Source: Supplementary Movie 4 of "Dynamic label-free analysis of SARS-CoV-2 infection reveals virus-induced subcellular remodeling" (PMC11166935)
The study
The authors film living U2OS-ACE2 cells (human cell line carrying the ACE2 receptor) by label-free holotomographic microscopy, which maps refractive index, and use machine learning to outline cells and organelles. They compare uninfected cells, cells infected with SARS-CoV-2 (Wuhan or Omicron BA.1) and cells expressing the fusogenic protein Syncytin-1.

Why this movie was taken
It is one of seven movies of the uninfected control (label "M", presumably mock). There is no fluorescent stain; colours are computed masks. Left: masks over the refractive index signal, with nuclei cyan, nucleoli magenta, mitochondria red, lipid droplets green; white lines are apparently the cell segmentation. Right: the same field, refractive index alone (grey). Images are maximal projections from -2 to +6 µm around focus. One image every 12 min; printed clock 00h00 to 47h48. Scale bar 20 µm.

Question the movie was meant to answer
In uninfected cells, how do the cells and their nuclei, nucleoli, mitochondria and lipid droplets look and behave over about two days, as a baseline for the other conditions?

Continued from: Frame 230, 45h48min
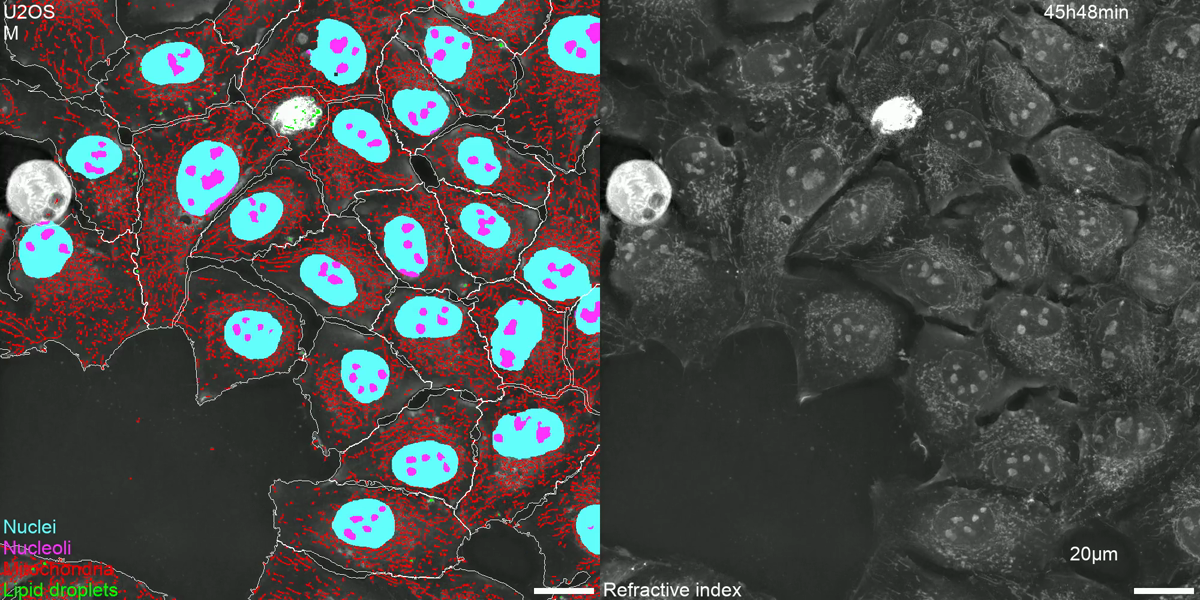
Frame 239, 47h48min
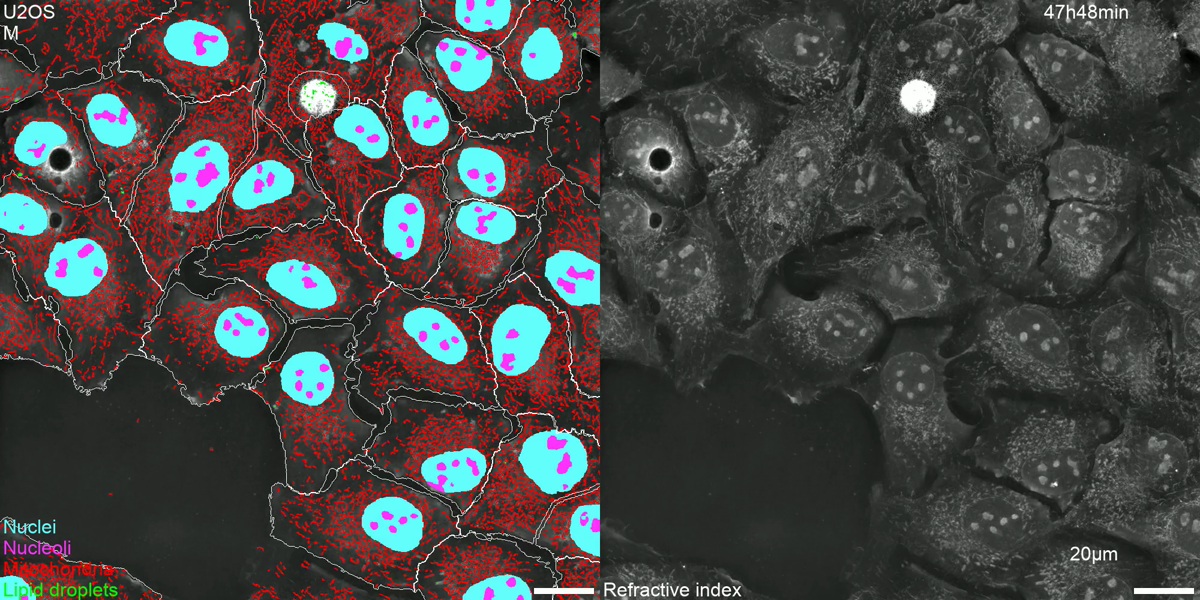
The vacuolated left-edge cell finishes mitosis after a long delay. Still round at 45h48, it is two bodies by 46h00, 72 min after rounding, two to six times longer than its neighbours. By 46h24 both daughters have masked nuclei and are flattening, and each takes one of the mother's two low-index pockets, the upper daughter the larger. Both pockets sharpen as the cells thin, so real swelling is uncertain, while nuclei and nucleoli in both re-form. Just below, another cell at the field edge is round around a dense chromosome mass at 46h36 and flattens by 46h48, probably the daughter of a further division.

At the upper-right corner a cell contracts and opens a gap by 46h48, shows dense chromosomes at 47h12 and is two joined bodies at 47h24; by 47h48 the daughter in view is flat, with a small nucleus lacking nucleolar mask. At the free edge, one cell migrates outward, its nucleus advancing about 19 µm as its lamella reaches the cell below.

The upper cell's shrunken nuclear mask appears only at the end, so masking error cannot be separated from nuclear change. The dead ball stays round and dense. The uninfected baseline is thus migration, repeated division, few droplets, one likely death and no convincing fusion.

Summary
Uninfected U2OS-ACE2 cells migrate, grow and divide, remodelling their organelles while staying individual cells. Sparse, elongated cells at 00h00 recoil and exchange contacts (02h00 to 03h36), then form a compact island by 08h00. Masked nuclei rise from about 8 to 28 by 47h48, through some 30 divisions in or at the edge of the field and some movement into it. In mitosis, cells lose their nucleoli, retract, round up and align their chromosomes, and nearly all split 12 to 36 min after contracting. Daughters then respread and regain nucleolated nuclei within about an hour (08h36 to 09h24, 33h36 to 34h36, 42h24 to 43h48). Cells followed from birth to division took about 16 to 26 h. Between divisions, lamellae open and close gaps, probably through changing actomyosin tension and adhesion. Mitochondria crowd around nuclei and fill new lamellae, forming long filaments where cells stretch. Lipid droplets stay few per cell, with a modest rise from about 13h00 to 21h00 and a local cluster at one cell's margin. One crowded upper cell probably dies, collapsing between 39h24 and 40h24 into a dense ball that lasts to the end. Divisions cluster between 41h36 and 44h48.

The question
The movie answers this clearly for cell behaviour and partly for organelles. The normal state is mostly single, smooth, oval nuclei with several compact or lobed nucleoli, extensive mitochondria and few droplets (00h00, 11h24, 30h00, 47h48). Mitosis interrupts it briefly (08h36 to 09h24, 34h24 to 35h36). Crowded nuclei and merged outlines mimic fusion, but later separation (03h36, 10h00) argues against it, and no convincing fusion appears. Vacuoles and one likely death belong in this baseline. Mitochondrial fission, fusion and function cannot be judged: 12 min intervals miss fast events, and the masks fail in dense cells and sometimes mislabel chromatin. One field gives no population rates, and comparison needs the other conditions.

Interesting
Large low-index vacuoles persist and are inherited. One passes to a single daughter at 08h48 and again at 26h48, and is still visible late in the movie; at 46h00 two vacuoles go one to each daughter. They may be swollen endosomes or macropinosomes. One vacuolated cell stayed rounded for 72 min with a crooked plate (44h48 to 46h00), but three other vacuolated cells (08h36, 26h24, 33h24) divided within about 12 to 24 min, so a vacuole alone does not delay mitosis. Size, position or an unrelated chromosome fault remain possible. Test with dextran uptake, LAMP1 and labelled chromosomes and spindles, timing many mitoses with and without vacuoles.

Neighbours divide in clusters, and shared ancestry explains much of this. Six of the cells dividing from 41h36 to 44h48 are three sister pairs, born at 21h12, 22h48 and 23h24. In five of seven pairs tracked to division, sisters divided within about 2 h of each other, although two pairs differed by about 5 h. In a colon cancer line, sister-cell fates were similar and this did not arise from proximity (PMC6299096). Here sisters often stay close, so space freed by rounding could still contribute. Test with FUCCI lineage tracking, shuffled-time statistics and laser removal of neighbours.

New lamellae can form before mitochondria enter (35h12 to 35h36, 39h24), suggesting that actin-driven protrusion leads and microtubule transport follows. I am moderately sure, since thin regions may hide mitochondria from the mask. Test with mitochondrial, actin and microtubule labels, plus low-dose nocodazole.

